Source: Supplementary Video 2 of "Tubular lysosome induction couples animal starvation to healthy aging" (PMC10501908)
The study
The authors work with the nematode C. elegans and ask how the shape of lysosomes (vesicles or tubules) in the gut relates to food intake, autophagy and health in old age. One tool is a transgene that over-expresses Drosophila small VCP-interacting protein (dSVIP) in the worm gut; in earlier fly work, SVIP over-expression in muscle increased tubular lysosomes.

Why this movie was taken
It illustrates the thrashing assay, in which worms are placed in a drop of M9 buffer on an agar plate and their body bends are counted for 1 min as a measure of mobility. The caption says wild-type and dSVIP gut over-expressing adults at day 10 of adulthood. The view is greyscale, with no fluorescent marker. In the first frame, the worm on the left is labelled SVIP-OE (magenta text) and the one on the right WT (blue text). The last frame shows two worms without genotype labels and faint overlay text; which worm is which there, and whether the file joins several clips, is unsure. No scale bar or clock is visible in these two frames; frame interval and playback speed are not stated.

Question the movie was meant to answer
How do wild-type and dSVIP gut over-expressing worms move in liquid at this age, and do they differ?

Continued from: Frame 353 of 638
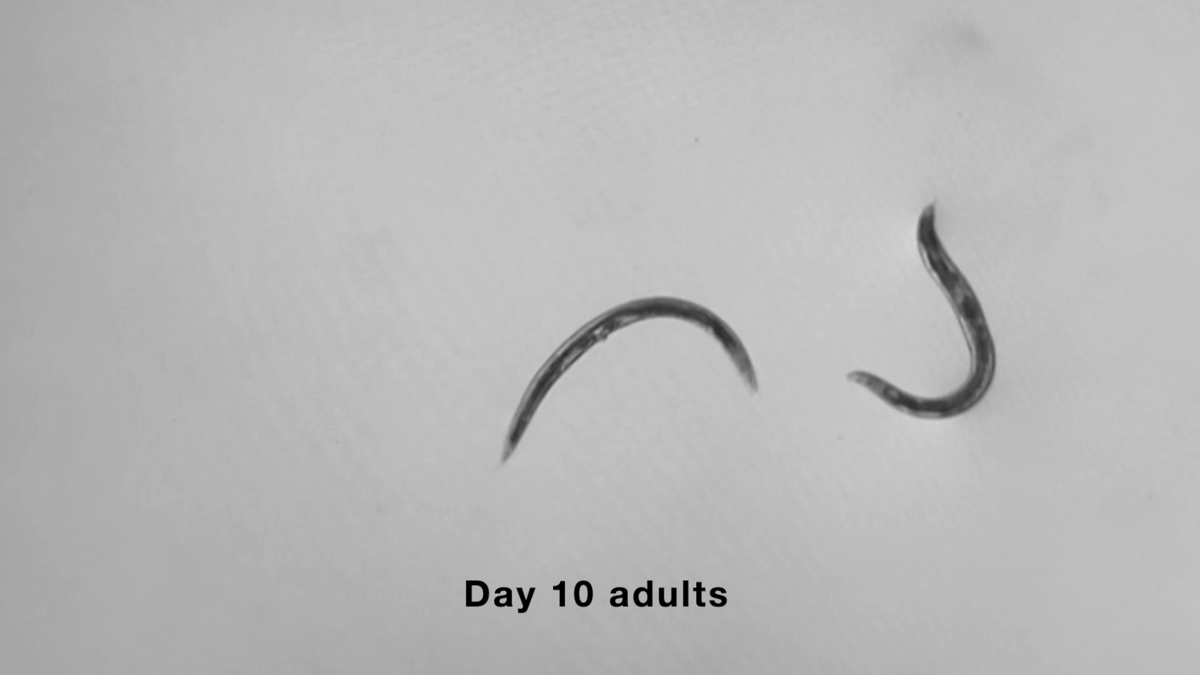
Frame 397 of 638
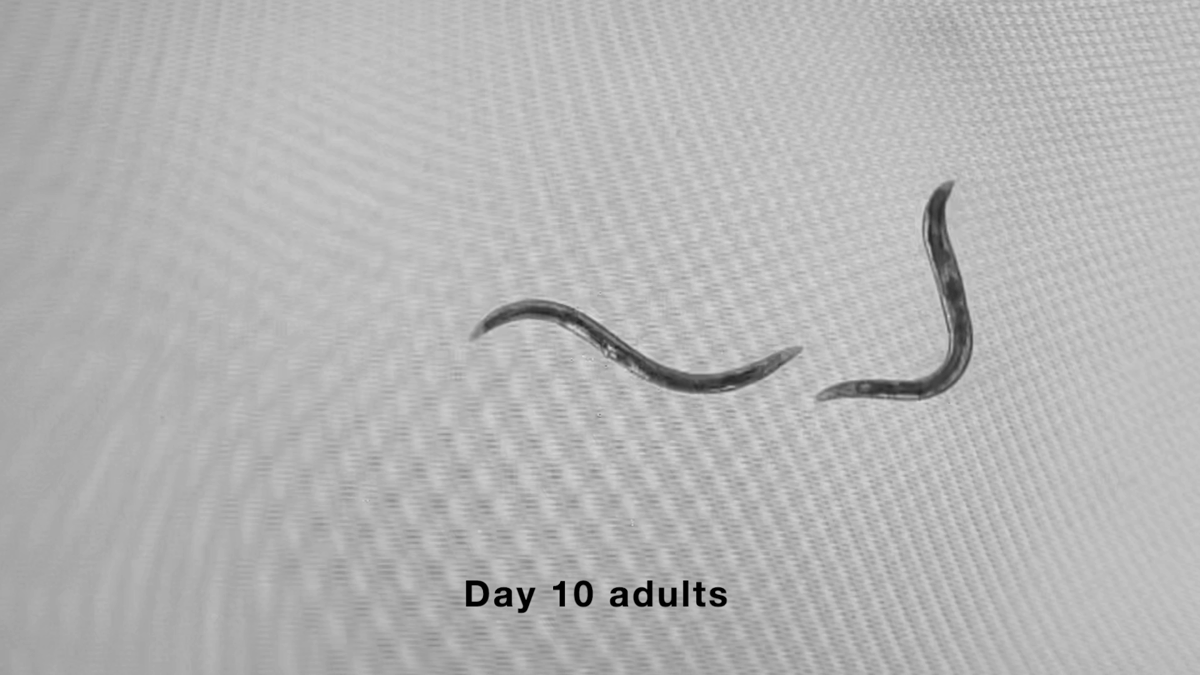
The SVIP-OE worm holds a long ventral stroke, then releases it quickly into a dorsal one, so the faster pace I noted last time was brief. Ventral muscles first tighten the C with the vulva inside. For about 14 frames the C then looks nearly still, though the head half straightens a little as the tail curls in, so the wave is still creeping back. Within about eight frames the head half swings out straight, and seven later it is bent dorsally as far as the vulva while the tail keeps its ventral curve. This repeats the slow build-up and fast release seen earlier, which again fits a stretch-threshold switch.

The wild-type worm begins to leave its stall. Its hooked head gradually straightens and finally tips slightly the other way, while mid-body stays concave on the same side. Elastic recoil could straighten the head but would not readily reverse it, so opposing muscles have probably begun to contract. A fully quiescent pause therefore looks less likely by the end, and slow switching more likely.

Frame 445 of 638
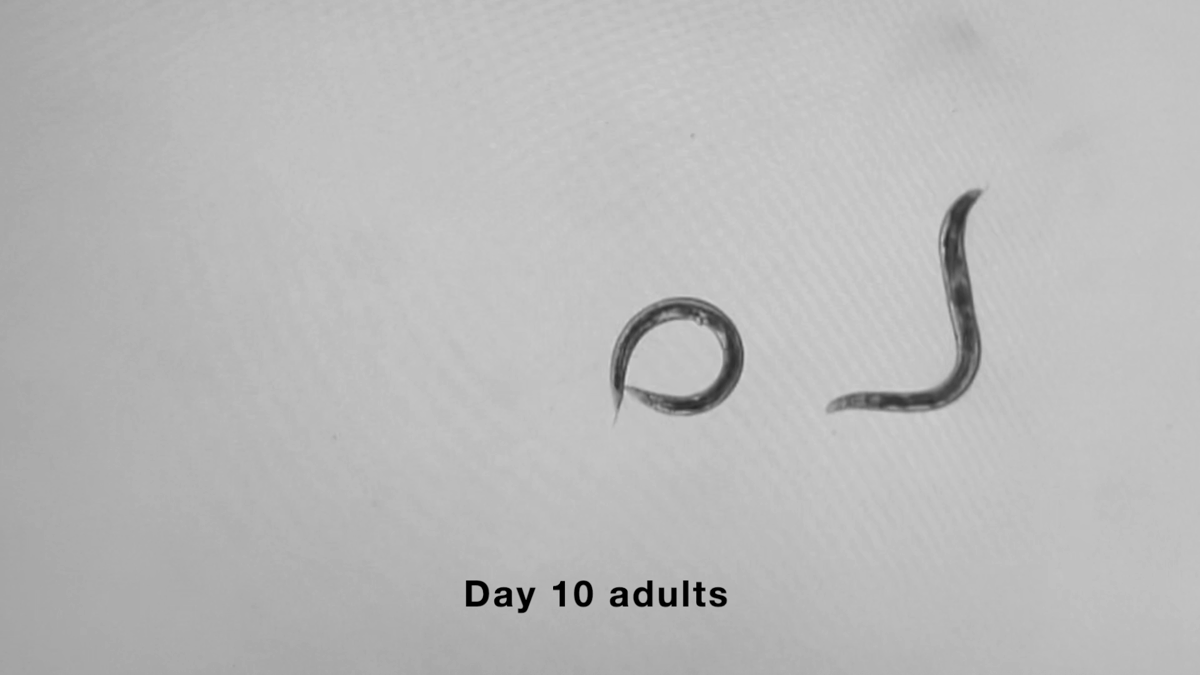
The SVIP-OE worm throws a quick dorsal stroke, then a ventral one so strong that the body closes into a ring. The dorsal bend reaches the vulva within eight frames, and by eight frames later the head half has swung across and mid-body has switched, with the vulva inside. During that swing, around frames 407 to 409, its head tip meets the wild-type worm's head tip. Over the next 32 frames ventral muscles keep shortening until the head meets or crosses the tail, its tightest bend so far. Earlier Cs passed curvature tailward as the head straightened, but here front and middle stay bent together, so ventral drive is probably lasting longer than the wave needs. Dorsal strokes stay short while ventral ones are long, which supports slow ventral release. A ventral coil resembling an omega turn, known from crawling worms and perhaps set off by the head contact, is another possibility.

The wild-type worm keeps the same mid-body bend, its head tip still turned slightly the other way, and shows no clear response to the contact. The counter-bend has not spread backward, so my claim that it was leaving its stall was premature: initiation without propagation, or a renewed pause, remains possible.

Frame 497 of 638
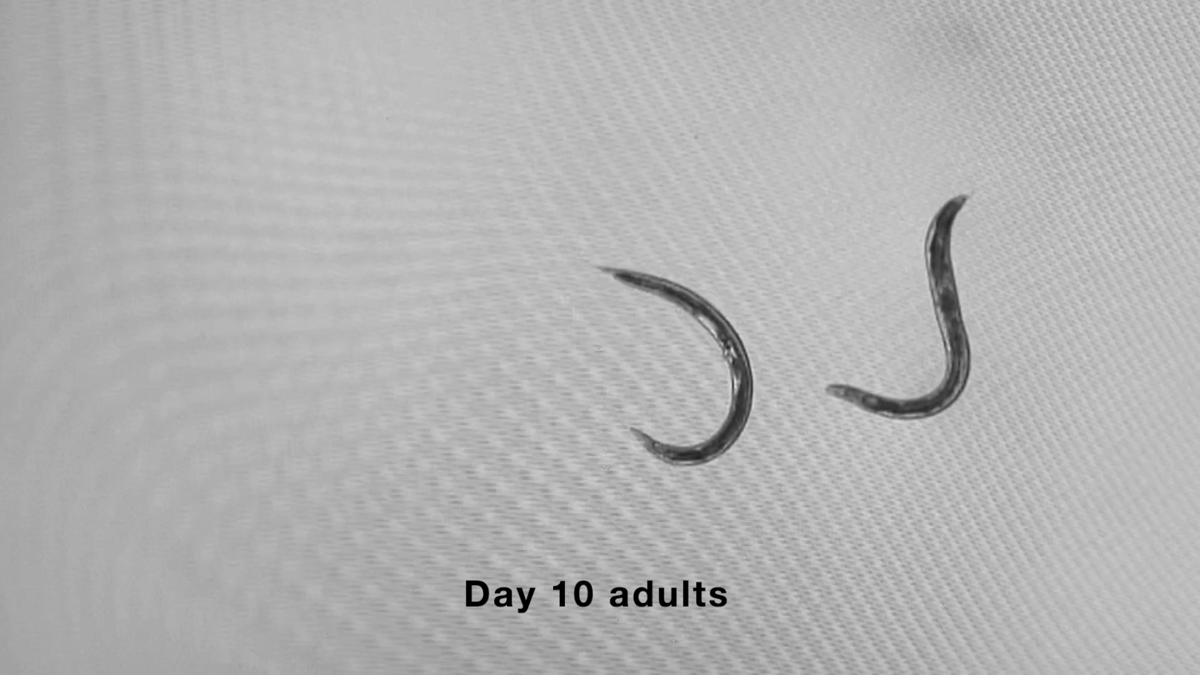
The SVIP-OE worm releases its ventral ring and returns to alternating strokes, so the strong coil was not a lasting contracture. The ring stays closed for about 13 frames. Within the next eight the head half has swung outward while the tail stays ventrally curved, and by frame 473 the front bends dorsally. The dorsal wave flattens instead of forming a deep C. The head then curls ventrally, and the bend spreads past mid-body until the animal forms a broad C with the vulva inside. Mid-body stayed ventral for about 60 frames through the ring, but dorsal for only about 12 afterwards. Ventral drive therefore overstays but still switches off sharply, with head leading tail. The tail-to-head axis has turned by about 60 degrees toward the ventral side across the coil, so an omega-like turn remains plausible.

The wild-type worm abandons its small head counter-bend. Its probable head gradually curls inward again, toward the concave side, while mid-body does not switch. The head still moves slowly, so the animal is not fully quiescent. Head muscles probably alternate weakly without recruiting the mid-body circuit, which favours my initiation-without-propagation idea.

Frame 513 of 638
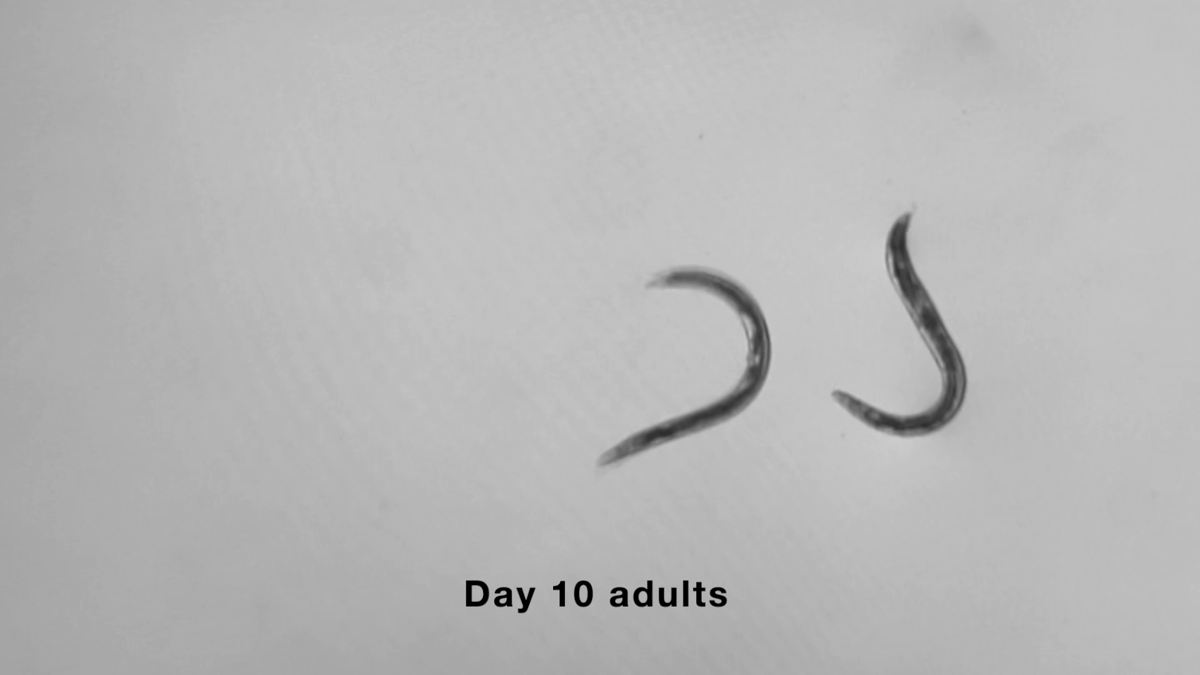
The SVIP-OE worm passes its ventral bend toward the tail, then releases the front half without holding the C. The head first curls slightly further inward, then straightens as the tail bends more. Between about eight and sixteen frames into this interval the head half swings out straight, leaving the ventral curve around the vulva and tail. Ventral drive therefore travelled backward instead of persisting in front and middle as it did during the ring. The ventral phase is still the long one: mid-body has been ventrally bent for about 30 frames, after a dorsal phase of about 12. Delayed ventral release thus looks graded, strongest in the ring and milder here. This release follows the one from the ring by about 50 frames, close to the worm's earlier slow cycles.

The wild-type worm tightens its existing bend, with head and rear halves drawing somewhat closer, but mid-body does not switch sides. Muscles on the concave side are probably still shortening, so my picture of weak alternation confined to the head is too narrow: the mid-body is being driven, but on the same side.

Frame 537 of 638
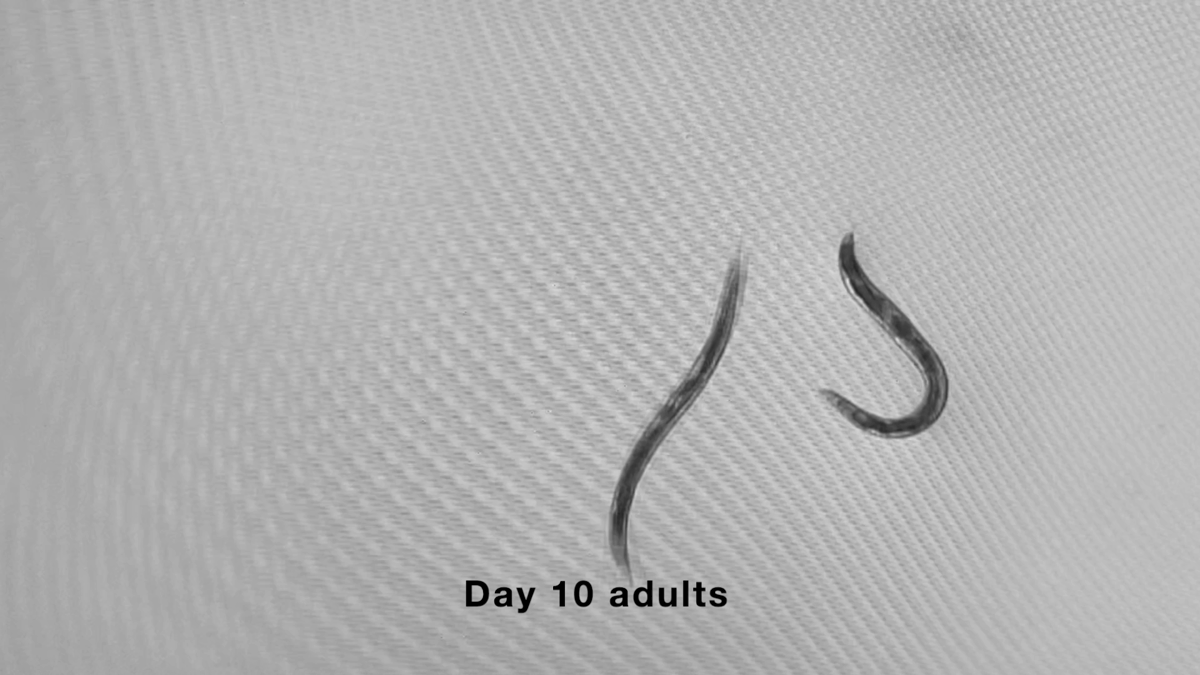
The SVIP-OE worm swims in quick, shallow strokes, its fastest rhythm so far. As the last ventral curve leaves the tail, dorsal muscles bend the front half as far as the vulva within about eight frames. Eight frames later the head has swung across and mid-body is switching, with the vulva passing from the outer to the inner side of the bend. By the end, the head half is dorsal again while a ventral curve remains behind it. One full cycle takes about 19 frames at mid-body, against about 22 in the first bout and 46 to 80 in the slow ones. The dorsal phase, about 12 frames, is no shorter than before; the ventral phase has shrunk to about seven, so the gain in pace comes mainly from quicker ventral release. Switching at such small curvature argues against the fixed stretch threshold I favoured; a threshold that varies, or a rhythm set by the circuit itself, fits better.

The wild-type worm only tightens the same bend slightly, its rear half drawing toward the head, probably through continued shortening, although flow from its neighbour's strokes could contribute.

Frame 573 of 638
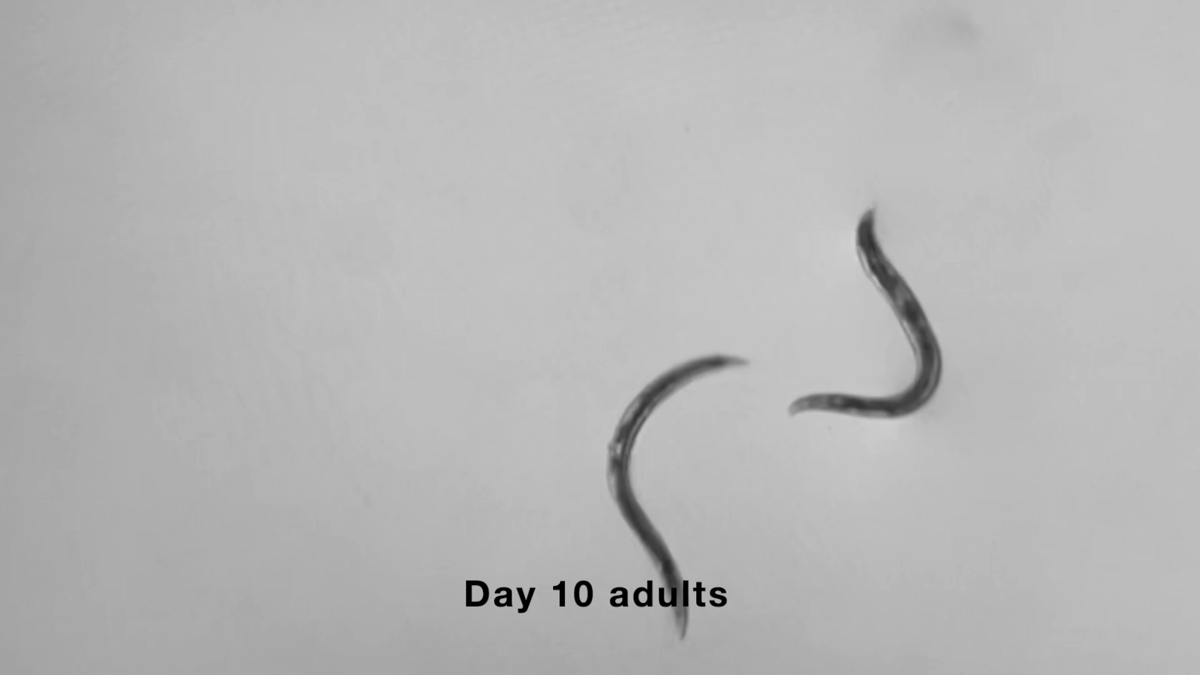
The SVIP-OE worm settles into steady swimming, repeating the same sequence of bends about every 24 frames. Dorsal muscles bend the head half, and six frames later the animal is a broad dorsal C with the vulva on its outer side. The head then swings out, a shallower ventral bend follows, and the dorsal C returns about 24 frames after the first. This matches its first bout, so the roughly 19-frame cycle was brief. Dorsal bends are now deeper and longer than ventral ones, about 15 to 18 frames against eight at mid-body, so the earlier ventral excess looks like a shifting balance of drive rather than a fixed defect.

The wild-type worm stops tightening and begins to open its bend, mostly in the last twelve frames. Its probable head half straightens and its tip turns slightly the other way, probably through opposing head muscles, although flow from its neighbour may help. Mid-body stays concave on the same side; the previous head counter-bend failed to spread, so this is not yet a completed switch.

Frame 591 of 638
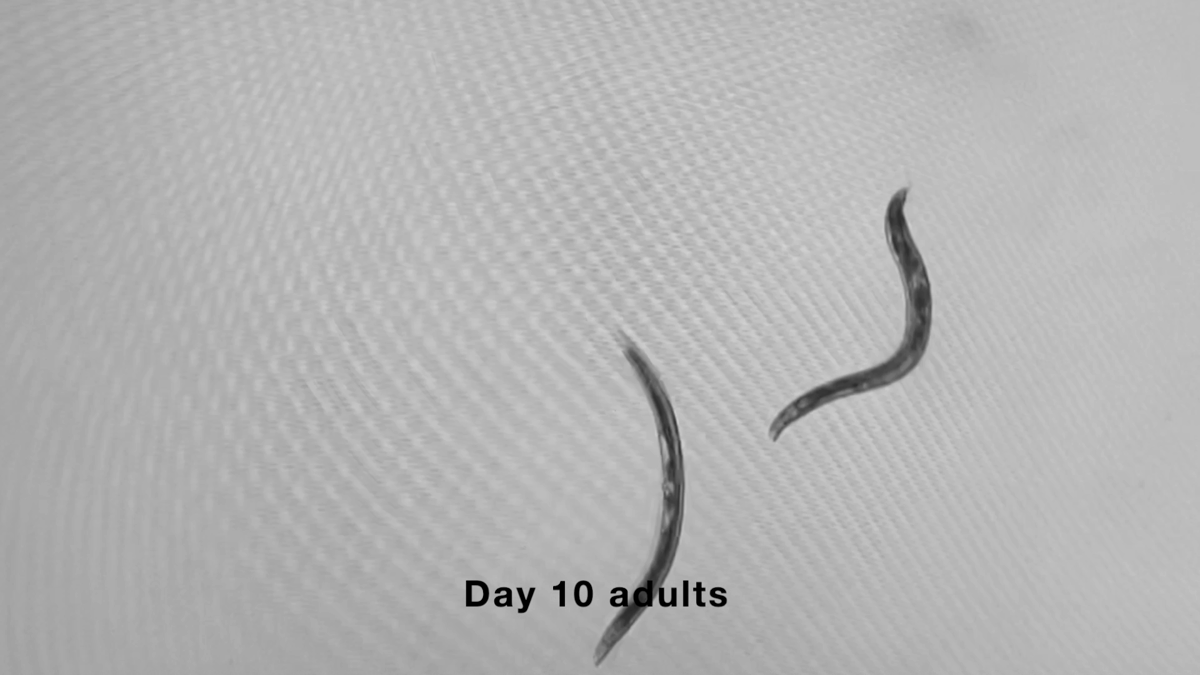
The SVIP-OE worm carries out another complete half-stroke, from dorsal C to ventral bend, with the wave again passing from head to tail. Its probable head half swings across first and is already ventrally curved while the tail keeps the dorsal bend. Within about nine frames mid-body has switched, with the vulva passing to the inner side, and by fifteen frames the whole body is ventrally bent. This bend stays shallower than the preceding dorsal C, so the dorsal bias continues. The front half is only beginning to straighten at the end, so the next dorsal stroke is running slightly later than a strict 24-frame rhythm predicts.

The wild-type worm keeps opening its bend. Its head half gradually swings outward, the counter-curve occupies more of the front, and the older bend flattens and creeps tailward. Opposing muscles are probably being recruited beyond the head this time, weakening my idea that initiation stays confined there. Mid-body still has not switched, and passive recoil may contribute.

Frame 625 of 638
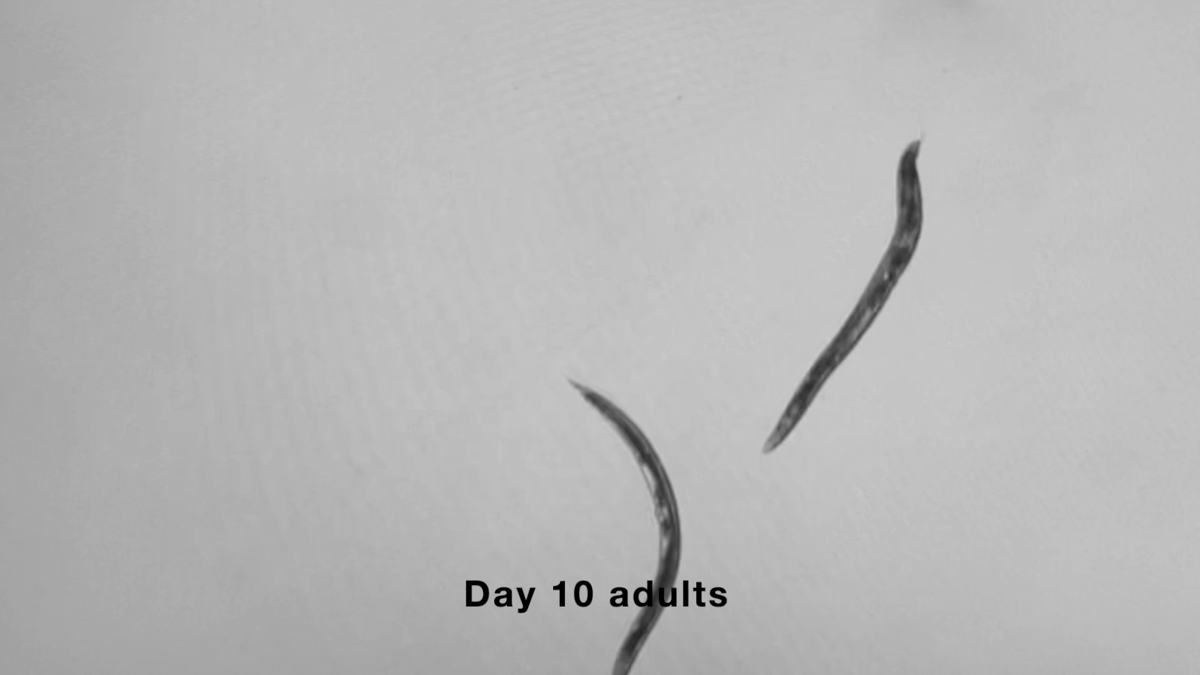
The SVIP-OE worm completes a full stroke cycle, so its motor circuit still alternates reliably at the end of the recording. Its head half swings out of the ventral bend within six frames, and by eleven frames dorsal muscles have shortened into a deep C with the vulva outside. The head then swings back and curls ventrally while the tail is still dorsally curved, and the whole body forms a ventral C by frame 619. The dorsal C comes about 29 frames after the last, slightly slower than the 24-frame rhythm. The ventral bend is now nearly as deep, so the dorsal bias was temporary.

The wild-type worm finally releases its long-held bend. Curvature slides tailward and the front and middle become almost straight, but the head-end counter-curve flattens instead of growing. The expected mid-body reversal has not formed, so I probably overstated opposing-muscle recruitment; relaxation and recoil may explain much of this. Slow switching remains its main difference, although one animal per genotype cannot establish a gut effect.

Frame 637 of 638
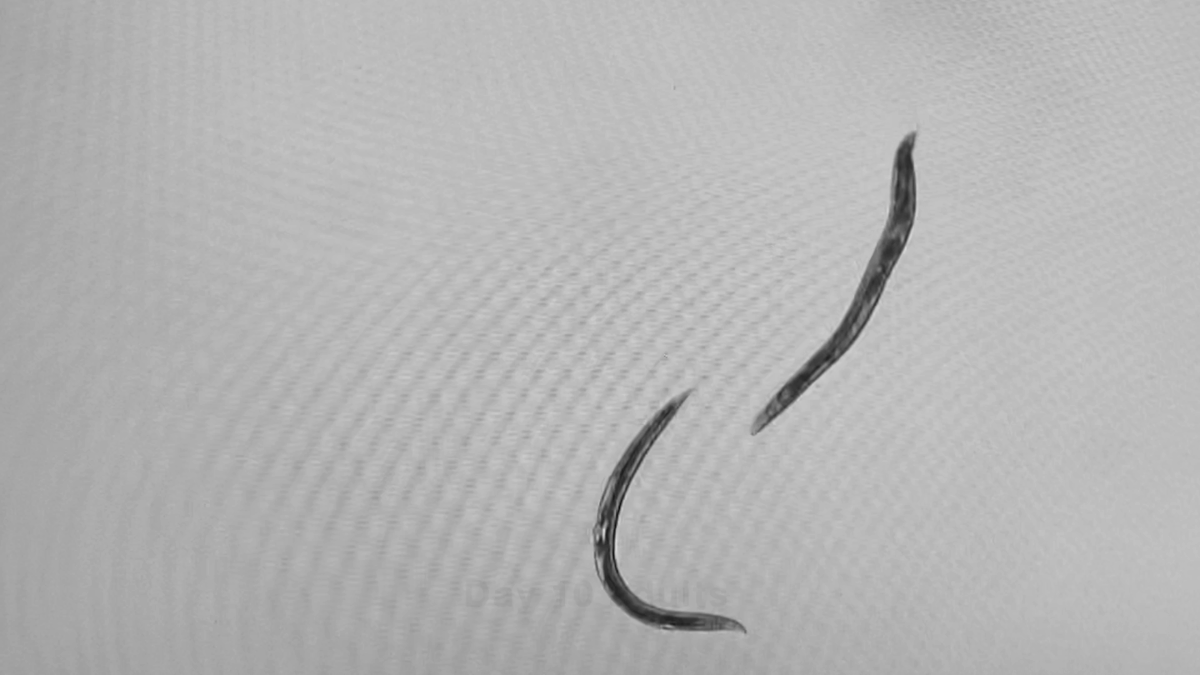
The SVIP-OE worm makes one more fast, complete reversal, from a ventral bend to a deep dorsal C. Its front half swings across first, forming an S while the tail is still ventrally curved. Within about ten frames the dorsal bend passes the vulva, now on the outer side, and the tail swings over last. Dorsal C's now come roughly 35 frames apart, after 29 and 24, so the rhythm is slowing again, although each stroke remains strong and head-led.

The wild-type worm bends its front half gently again, apparently toward the same side as its old bend, whose remnant lies near the tail. Its release was therefore not followed by a real mid-body reversal; weak same-side drive, or flow from its neighbour's nearby tail, could explain this.

Over the recording, SVIP-OE switches sides far more often, while wild type forms deep bends but rarely reverses them. That points to motor drive or switching more than muscle force. Healthier gut lysosomes might support this indirectly, but two animals cannot show it.

